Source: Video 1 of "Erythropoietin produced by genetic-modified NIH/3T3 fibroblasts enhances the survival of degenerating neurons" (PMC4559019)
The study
The authors made a mouse fibroblast line that overexpresses EPO and tested medium conditioned by it on PC12-INT-EGFP cells. These PC12 cells overexpress the neuronal intermediate filament protein α-internexin fused to EGFP and serve as a cell model of neurodegeneration. They were given NGF (100 ng/mL) for 6 days to induce neuronal differentiation before treatment.

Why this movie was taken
It is one of five time-lapse movies comparing treatments. Here the cells received 50% v/v medium conditioned by unmodified 3T3 fibroblasts, a control without the EPO construct; EPO was undetectable in this supernatant by ELISA. The others are 3T3-EGFP medium, EPO-3T3-EGFP medium, recombinant human EPO and vehicle. Single panel: bright-field (grey) merged with green fluorescence from α-internexin-EGFP. Images were taken every 20 min for 48 h and played at 10 images/s; the file has 170 frames, more than this schedule gives, so exact frame times are unsure. No clock or scale bar is visible in the two frames seen.

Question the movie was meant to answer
How do the shape of the cells and the distribution of the green fusion protein behave over time in this medium?

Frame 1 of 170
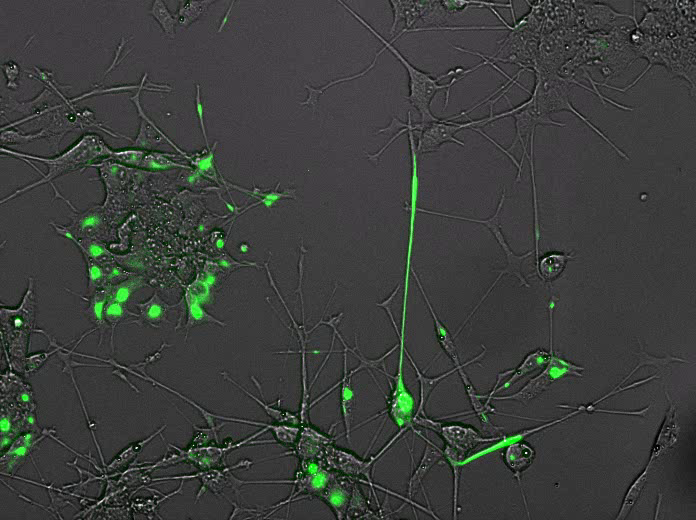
These PC12 cells, derived from a rat adrenal chromaffin tumour, have taken on a neuron-like form after six days of NGF. In PC12 cells, NGF acting through TrkA sustains ERK signalling, slows division and drives neurite growth on microtubules, with actin-rich growth cones at the tips. α-Internexin normally assembles into intermediate filaments that support neurites and move along microtubules by slow transport. In excess it can accumulate in the soma and neurites and stress the cell: other work on α-internexin-EGFP PC12 cells found massive filament accumulation, swollen mitochondria and degenerating neurites late in NGF treatment (PMC3428284), hence their use as a degeneration model.

At the start, differentiation is well established: cells sit singly or in clumps and send out long, branched neurites, many contacting neighbours. α-Internexin-EGFP is already unevenly distributed. Many cells show little or none, whereas those at the edge of the granular clump hold compact, bright masses in their bodies, probably aggregates. One isolated cell carries the protein from its soma along a long neurite with a spindle-shaped swelling, and a thick labelled process behind the soma, whose thin end points back to it, probably belongs to the same cell; both suggest dense filament accumulation, though individual filaments are unresolved. A few cells are rounded and vacuolated, possibly stressed.

The 3T3 medium lacks detectable EPO, so the movie asks whether neurites and α-internexin deposits persist, spread or collapse with other fibroblast-secreted factors alone.

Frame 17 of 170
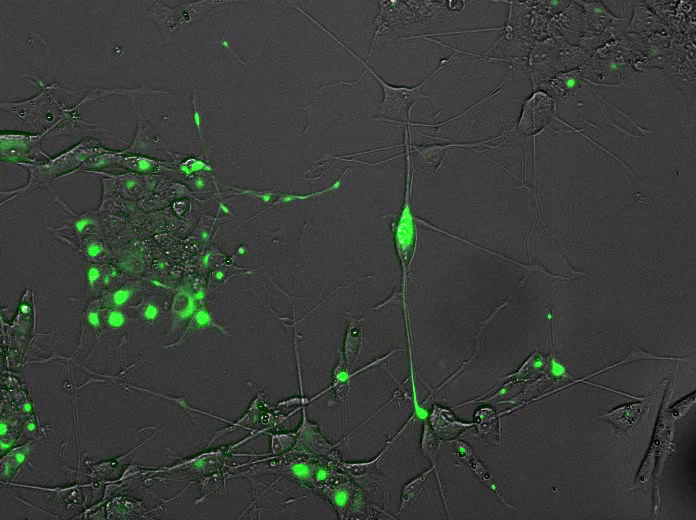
The neurite-bearing cell that carried most of its α-internexin in a long process is now migrating by moving its soma along that neurite, covering much of the process's original length, fastest mid-interval and then slowing. The filament-rich swelling ahead draws back into the soma, leaving a thin, faint leading process, so the deposit moves with the cell body rather than flowing out to the tip. In migrating neurons, actomyosin and dynein move the soma this way; that is probable here.

The cell's thick, bright rear process shortens early into a dense terminal bulb, which then stays put while the trailing neurite stretches behind the advancing soma. The bulb probably stays attached there.

Beside the granular clump, another cell lengthens a beaded α-internexin neurite, so growth continues, while clump-edge deposits persist. At least one rounded, vacuolated cell seems to spread and crawl, weakening my suggestion of stress.

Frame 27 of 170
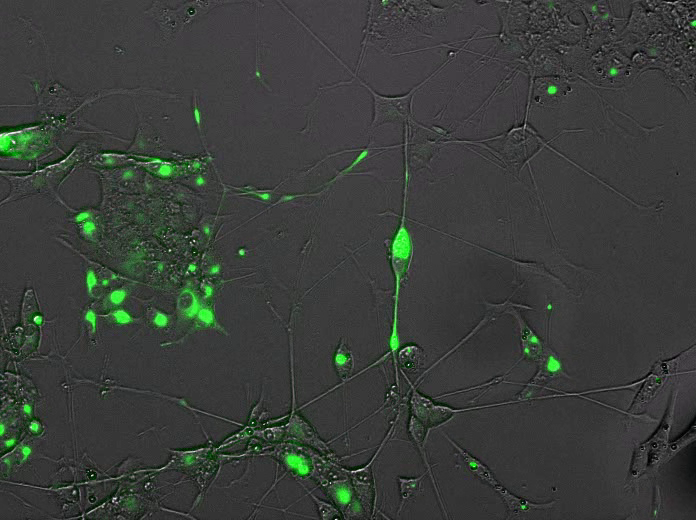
The migrating cell now pulls in its rear. Its soma stops advancing and slips slightly back toward the terminal bulb while that bulb still holds, suggesting tension along the trailing process. The bulb then lets go and travels steadily toward the soma, shortening the process markedly, so the attachment I proposed was temporary. Actomyosin contraction after adhesion loss is probable. A vacuolated, motile cell reaches the bulb around its release and may have disturbed the attachment, but timing alone does not prove it. α-Internexin stays concentrated in the bulb and soma, showing that a filament-rich neurite can still be remodelled.

Beside the clump, the beaded neurite keeps extending as its terminal α-internexin swelling elongates and advances, while the beads behind it hold position. A brightly labelled cell at the clump's upper edge rounds up, then leaves small, dimmer spots: possibly death, though division is not excluded. Deposits along the lower edge persist.

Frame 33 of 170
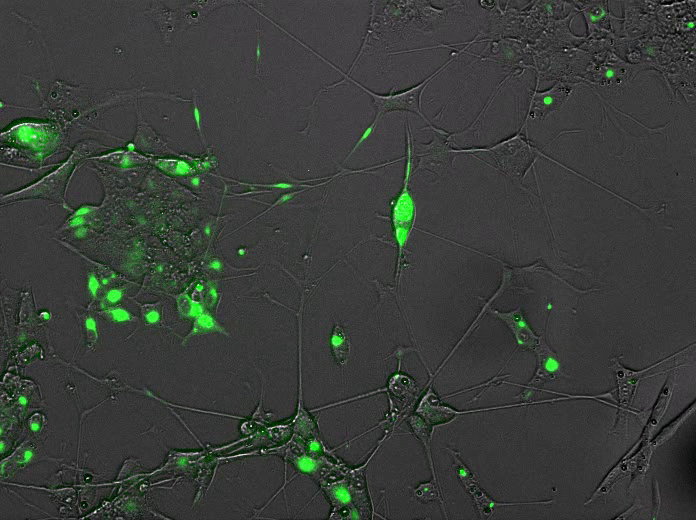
The migrating cell completes a cycle of rear retraction and then surges forward. Once detached, the trailing bulb accelerates toward a nearly stationary soma and merges with its rear; the soma moves ahead only when the bulb is almost home. That order supports the idea that rear attachment was holding the cell back, with actomyosin contraction probably recovering the process. Its α-internexin joins the soma deposit rather than staying behind, leaving a faint tapering tail, while the leading process thickens and brightens near the soma. The vacuolated neighbour stretches out, rounds up and settles at a neurite junction, so its rounding is reversible.

Beside the clump, the terminal α-internexin swelling advances, then stalls as a thin connection to the neighbouring cell becomes visible, possibly contact. The beads I called stationary on one neurite now lie on separate strands, one moving outward, the other outward and back, suggesting mobile cargo or neurites shifting under tension. Clump-edge deposits persist while their cells rearrange.

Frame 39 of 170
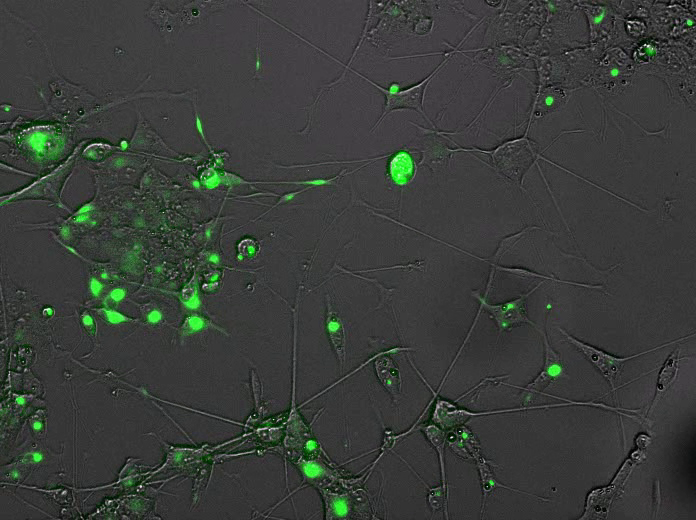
The migrating cell loses its polarity. It recovers the rest of its tail, then abruptly withdraws the leading process while its soma surges to the crossing neurites. There it rounds up and nearly stops, with α-internexin filling the soma. Cortical contraction and loss of adhesion probably drive this; it could precede repolarisation, division or death, and so far there is no sign of the last two.

The α-internexin swelling I called stalled at its neighbour loses its tail toward the clump, shortens and ends as a compact spot on that cell's body. It was probably released and pulled in along the connection; uptake is not shown. Another swelling keeps advancing outward from the clump, while the one beside it barely moves.

A vacuolated cell leaves the clump's edge, stretches to a loose bright particle, then rounds with that particle apparently attached, so some inclusions might be scavenged rather than made. The vacuolated cell at the neurite junction has spread again, so its settling was brief.

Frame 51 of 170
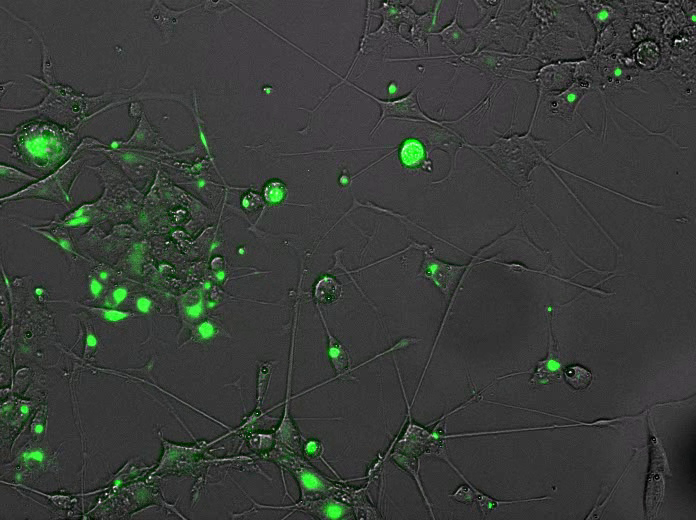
A clump-edge cell now shows that the two advancing α-internexin swellings lay on its leading processes: it detaches, moves its soma quickly out along them, and draws the swellings back into itself. It pauses as a spindle while a small bright body appears at its front, then reverses and rounds up near a vacuolated cell, leaving that body on a neurite strand. Process rupture or shedding is probable, giving a possible source of loose bright particles. The vacuolated cell itself weakens my scavenging idea: it crawled off without the particle I thought attached, yet keeps its own inclusion.

The first migrating cell stays rounded and bright, with slight drift and small granular material beside it. Repolarisation has not begun; the material could be blebbing or debris, so death is not established.

Farther down, a spindle cell's soma reverses course after another vacuolated cell reaches it, its deposit moving with it. Lower clump-edge deposits persist, so these aggregates are stable even while their host cells remain motile.

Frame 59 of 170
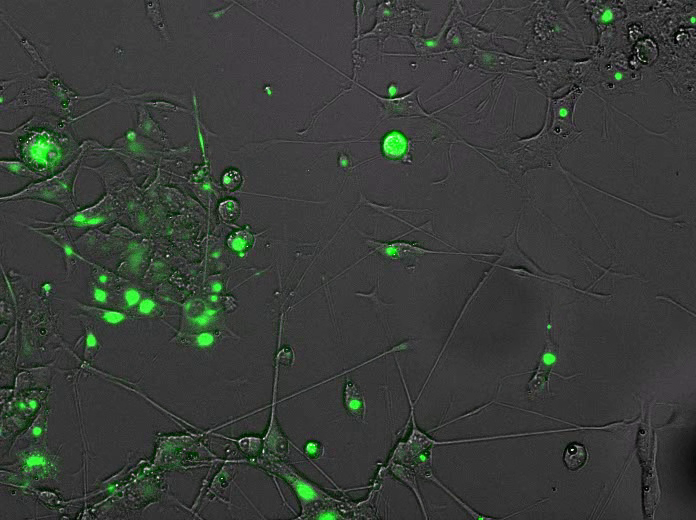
The rounded, vacuolated cells combine brief crawling with long rounded phases. One stretches along the neurites, quickly reaches the vacuolated cell beside the retreating clump-edge cell, and rounds again; both then move to the clump's margin. The retreating cell pauses, then shifts to a stationary α-internexin particle and ends touching it. Contact is clear, uptake is not.

Cells with compact deposits keep migrating too. The spindle cell whose soma reversed continues away from its old process, shortening into a compact cell with its deposit inside. A cell at the neurite crossing repolarises into a long spindle, while the branched tip of a neurite below it draws back from the strands there; that tip probably belongs to the lower multipolar cell, whose neurite runs toward it. Another steadily draws a labelled tip toward its soma after its vacuolated neighbour leaves.

The first migrating cell drifts slightly but stays round and bright, without visible division or breakup; prolonged arrest remains the safest reading. Lower clump-edge deposits rearrange but persist, so in this EPO-undetectable medium, aggregation and motility still coexist.

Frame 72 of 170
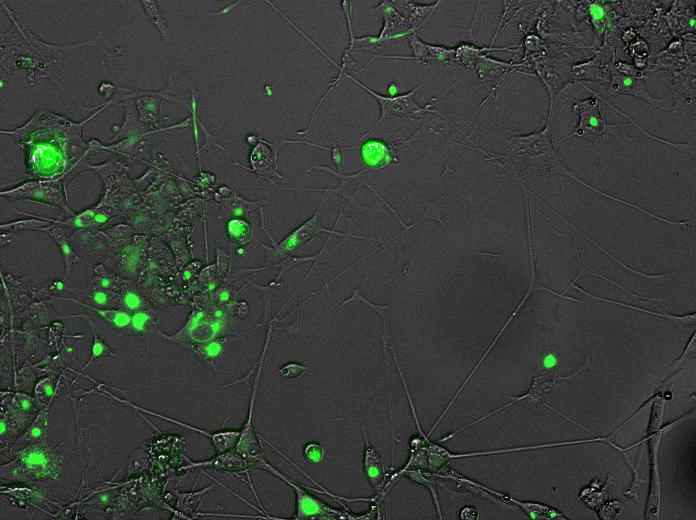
Motility and loss now run side by side. A cell in the lower network contracts and its α-internexin-EGFP brightens; as it does so, its long, faintly labelled neurite disappears abruptly, probably released and withdrawn. The cell rounds up, then abruptly becomes a dim cluster of vesicles. That order suggests loss of adhesion and blebbing followed by loss of membrane integrity, so this is the clearest probable death so far.

The lost neurite had met a process of the lower multipolar cell. Once it is gone, that process straightens and runs on to the branched tip near the crossing, as if freed from a sideways pull. The cell that repolarised at the crossing crawls toward the clump, quickly at first and then more slowly, losing its long rear process and turning as its deposit lengthens.

The cell drawing in its labelled tip finishes early. Its compact deposit then holds still while the flat body shifts away, leaving it at the margin.

Of the clump's vacuolated visitors, one enters the clump while another climbs along it and leaves. The first migrating cell stays round and intact; lower clump-edge deposits persist.

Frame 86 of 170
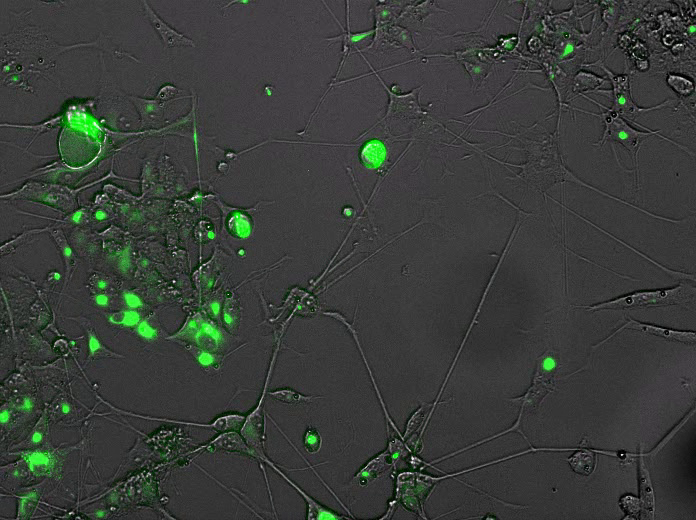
A large α-internexin-rich cell above the clump is probably losing control of its volume. Its packed interior first loosens, then a smooth, weakly labelled compartment swells steadily beneath it, squeezing the dense protein into a cap at the opposite pole, where a vesicle-filled lobe that first appeared at the cell's side also ends up. Water influx into a giant bleb or merged vacuoles would explain the swelling. The surrounding processes persist, so death is not yet established.

The cell that repolarised at the neurite crossing reaches the clump's lower margin and brings its deposit there. Some edge aggregates therefore arrive with migrating cells rather than forming in place. A vacuolated cell crawls down the neurites to a distant junction; a small labelled body seems to travel with it briefly, then stays behind, consistent with transient adhesion rather than uptake.

The lower multipolar cell's long neurite loses a distal branch early and straightens, suggesting tension. The first migrating cell remains round, bright and intact, and most lower clump-edge deposits persist.

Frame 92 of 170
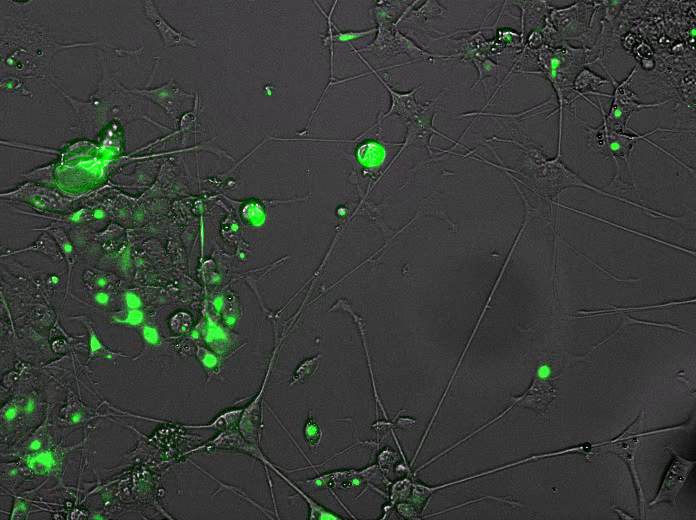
The large α-internexin-rich cell above the clump is not simply bursting. Its swollen compartment persists while the dense cap is compact at first; then, abruptly, a second smooth compartment appears and the vesicle-filled lobe that already bordered the cap stretches out on the far side. The protein ends as strands between and over the compartments. That favours several large blebs or vacuoles forcing the filament mass apart, with contraction possibly driving the late change. The steady swelling I described has nearly stopped. The lobe could instead be an overlying vacuolated cell, so lysis is not shown.

On the straight neurite entering the clump, a spindle of α-internexin slides inward, passes the granular contact at the margin and then slows. Bulk retraction or a moving swelling fits better than slow filament transport.

The vacuolated cell at the neurite junction leaves, elongates, rounds at the clump's edge and apparently works its way among the lower deposits. The first migrating cell stays round, but a poorly labelled pocket now appears inside, hinting at vacuolation.

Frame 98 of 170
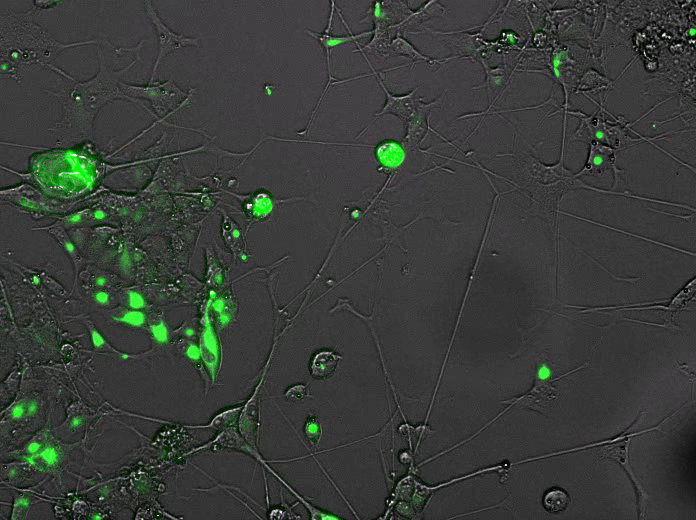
The large α-internexin-rich cell above the clump recovers a compact outline instead of lysing. Its vesicle-filled lobe shrinks quickly to a few vesicles at the margin while dense protein gathers around a dark round space, and the body then becomes one oval with shifting strands inside. Retraction of a large bleb by cortical actomyosin would fit, but vesicles left outside the margin mean that an overlying vacuolated body is not excluded; internal vacuoles probably remain.

The α-internexin spindle on the straight neurite, which I described as slowing, disappears abruptly into the clump's lower edge. A cell there then stretches out, with a filament-rich process behind its soma and a dimmer, probably nuclear, region in the labelled body. The speed suggests neurite recoil after detachment, probably into this cell, so part of that edge deposit can be remodelled rather than being an inert aggregate.

The first migrating cell loses its poorly labelled pocket while drifting along the neurites, weakening my suggestion of vacuolation. The other round, bright cell at the clump's side becomes lumpy only at the end, possibly early blebbing.

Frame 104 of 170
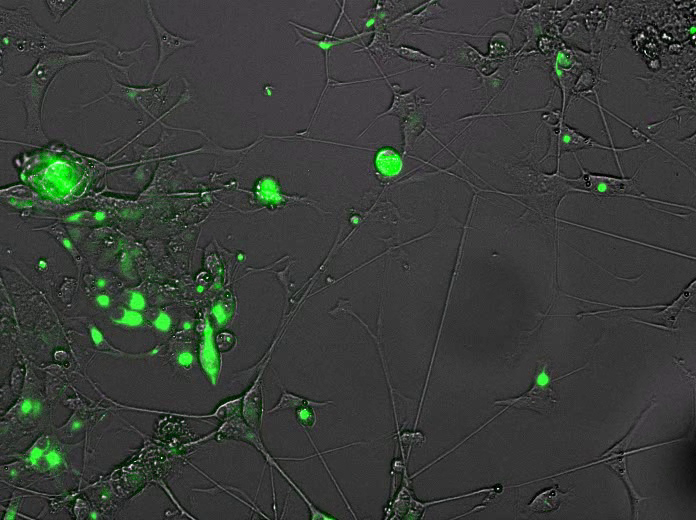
The α-internexin-rich cell at the clump's lower edge pulls in the process behind its soma. The curved process straightens early, shortens quickly and merges into a compact wedge, while the dim, probably nuclear, region becomes hard to see. Actomyosin contraction is probable, and this again shows that dense filament material can be remodelled.

A vacuolated cell crosses the neurites rapidly to reach this cell, then slows and rounds against it. Another crawls into the clump with its own deposit, leaving behind the labelled particle it had touched, which favours transient contact over uptake. Two deposit-bearing cells on the far neurite network separate steadily, each deposit staying with its soma.

The large cell's recovery was not stable: a round compartment reappears, then its filaments contract into rings and unlabelled blebs push out at its edge. The round cell at the clump's side bulges, smooths and bulges again, strengthening the blebbing interpretation; neither has lysed. The first migrating cell remains round.

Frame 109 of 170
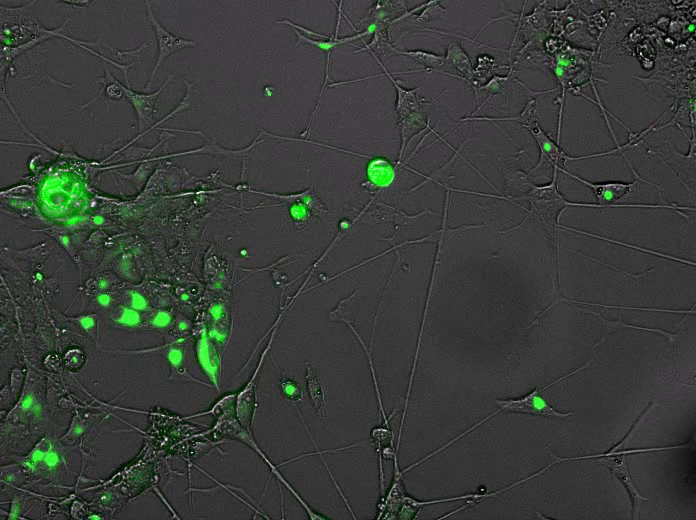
The blebbing cell at the clump's side is now shrinking as it moves away along the neurites. It steadily becomes a small, lobed body but keeps its α-internexin, so cell loss is probable without clear lysis. The large cell instead recovers a round outline; its filaments spread into coils around dark, probably vacuolar spaces, so the contraction I described was transient.

The vacuolated cell that rounded against the lower clump-edge cell flattens, crosses open substrate quickly, then slows and rounds beside another, carrying its small labelled inclusion. The elongated edge cell shows its dim, probably nuclear, region again.

Nearby, a short α-internexin spindle withdraws its process and compacts, while a labelled neurite tip that had been gliding along that process keeps advancing to the clump on a thin strand, probably from another cell farther back. Neurite growth therefore continues after its neighbour's process is gone. In the far lower cell, the deposit at the margin now lies within the lengthening body. The first migrating cell stays round.

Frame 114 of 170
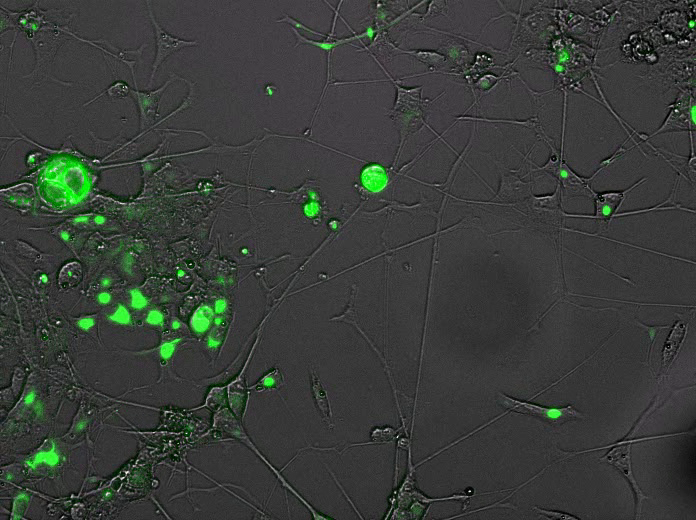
The α-internexin-rich cell at the clump's lower edge collapses its polarity: its pointed end is drawn in quickly, the body becomes pear-shaped and then oval, and it then holds that form. Loss of adhesion and actomyosin contraction probably drive this. The protein mottles the rounded body but stays inside it, so this edge cell cycles between stretching and rounding.

In the large cell, filaments shift before settling late as bright partitions between several dark, round spaces. Vacuoles displacing a deformable filament mass fits best, with membrane integrity apparently kept.

Below the clump, two neighbouring deposits join into one irregular mass; fusion or overlap of contracting cells are both possible. The far lower cell advances as a spindle with its deposit, again showing that the deposit belongs to it. The two deposit-bearing cells that had separated now draw closer, so that movement was reversible. A vacuolated cell leaves its partner, crosses to the clump and rounds there, keeping its inclusion. The first migrating cell stays round.

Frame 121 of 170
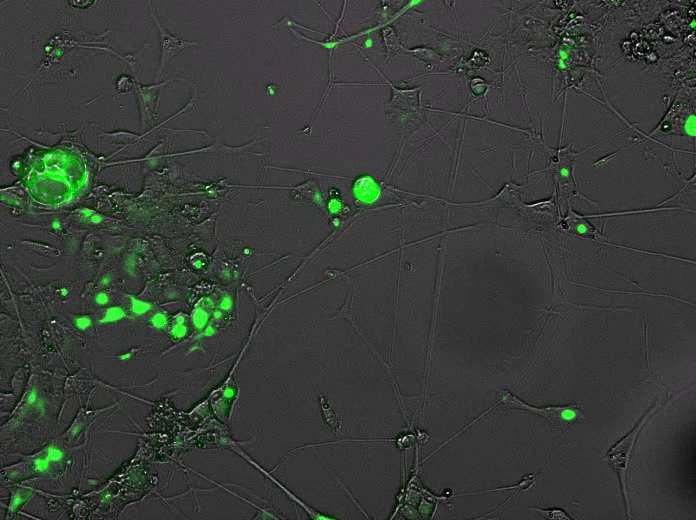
A neurite lets go of the clump and recoils. Its α-internexin-rich tip had grown across an edge cell; after that cell rounds up and moves in among its neighbours, the tip reappears on the open side, retreats quickly along its own strand, shortens into a compact spot and stops. Loss of adhesion and release of tension would explain this. The shaft behind the spot becomes too faint to follow, so the tip may also have separated, which would be one way to make loose bright particles without cell death.

The vacuolated cell below the clump crawls quickly to the multipolar cells, then stops with its deposit still compact among them; close contact is clear, engulfment is not.

The shrinking cell drifts along the neurites to the still-round first migrating cell. Its upper lobe dims and parts from it as a flat, spreading body, so part of what I called lobing was probably a second cell.

In the large cell, an edge bleb comes and goes while its filaments are pushed into finer partitions between more vacuole-like spaces. The joined mass below the clump resolves into two lumps again, favouring overlap over fusion.

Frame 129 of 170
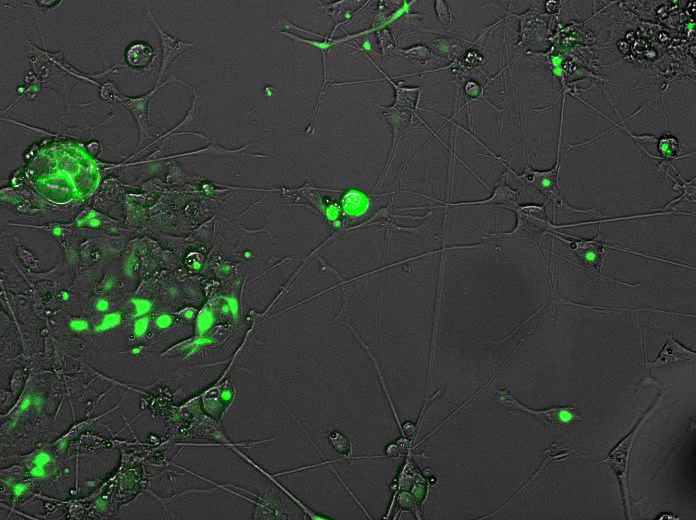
At the far side of the network, a brightly labelled cell disappears abruptly, while a rounded, vesicle-filled body with small labelled inclusions, which had already come up against it, is left at that place. The bright cell lay at the edge of view, so it may have moved out of sight as easily as lost its α-internexin-EGFP; membrane failure is possible but not shown.

At the clump's lower edge, a forked labelled process reaches outward, then widens near its base. It crosses both the α-internexin-rich cell there and a smaller labelled neighbour, so its owner is uncertain. The edge cell that had rounded stretches again beside it, so its rounding was reversible. The recoiled neurite tip shortens further into a compact spot, as expected once tension is lost.

The two deposit-bearing cells on the far network separate again, each keeping its deposit. The large cell stays round and widens a little as its filaments reorganise from fine rings into thicker, Y-shaped partitions, indicating shifting internal compartments without lysis. The first migrating cell remains round and drifts closer to its shrunken neighbour.

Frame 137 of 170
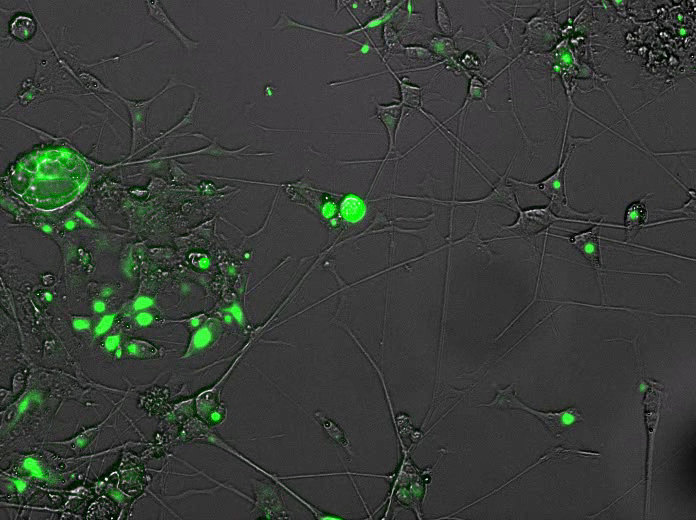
The forked process at the clump's lower edge probably belongs, at least in part, to a cell other than the large α-internexin-rich one beside it. Its branches swing sideways and merge, then condense into a deposit linked to the first soma by a thinning strand. The link breaks, and the deposit moves off inside a spindle-shaped, vesicle-containing cell that rounds against the neighbouring deposits, while the first soma becomes a compact teardrop. Transfer of a torn process is less likely but not excluded.

At the far side of the network, the vesicle-filled body crawls away along the neurites, stretching and then rounding near a junction with its labelled inclusion. It is a living, motile cell, and so not the remains of the bright cell that disappeared there.

The large cell flattens to an oval as its Y-shaped partitions shift and a weakly labelled compartment widens below them, consistent with vacuole expansion or fusion displacing filaments. The first migrating cell remains round.

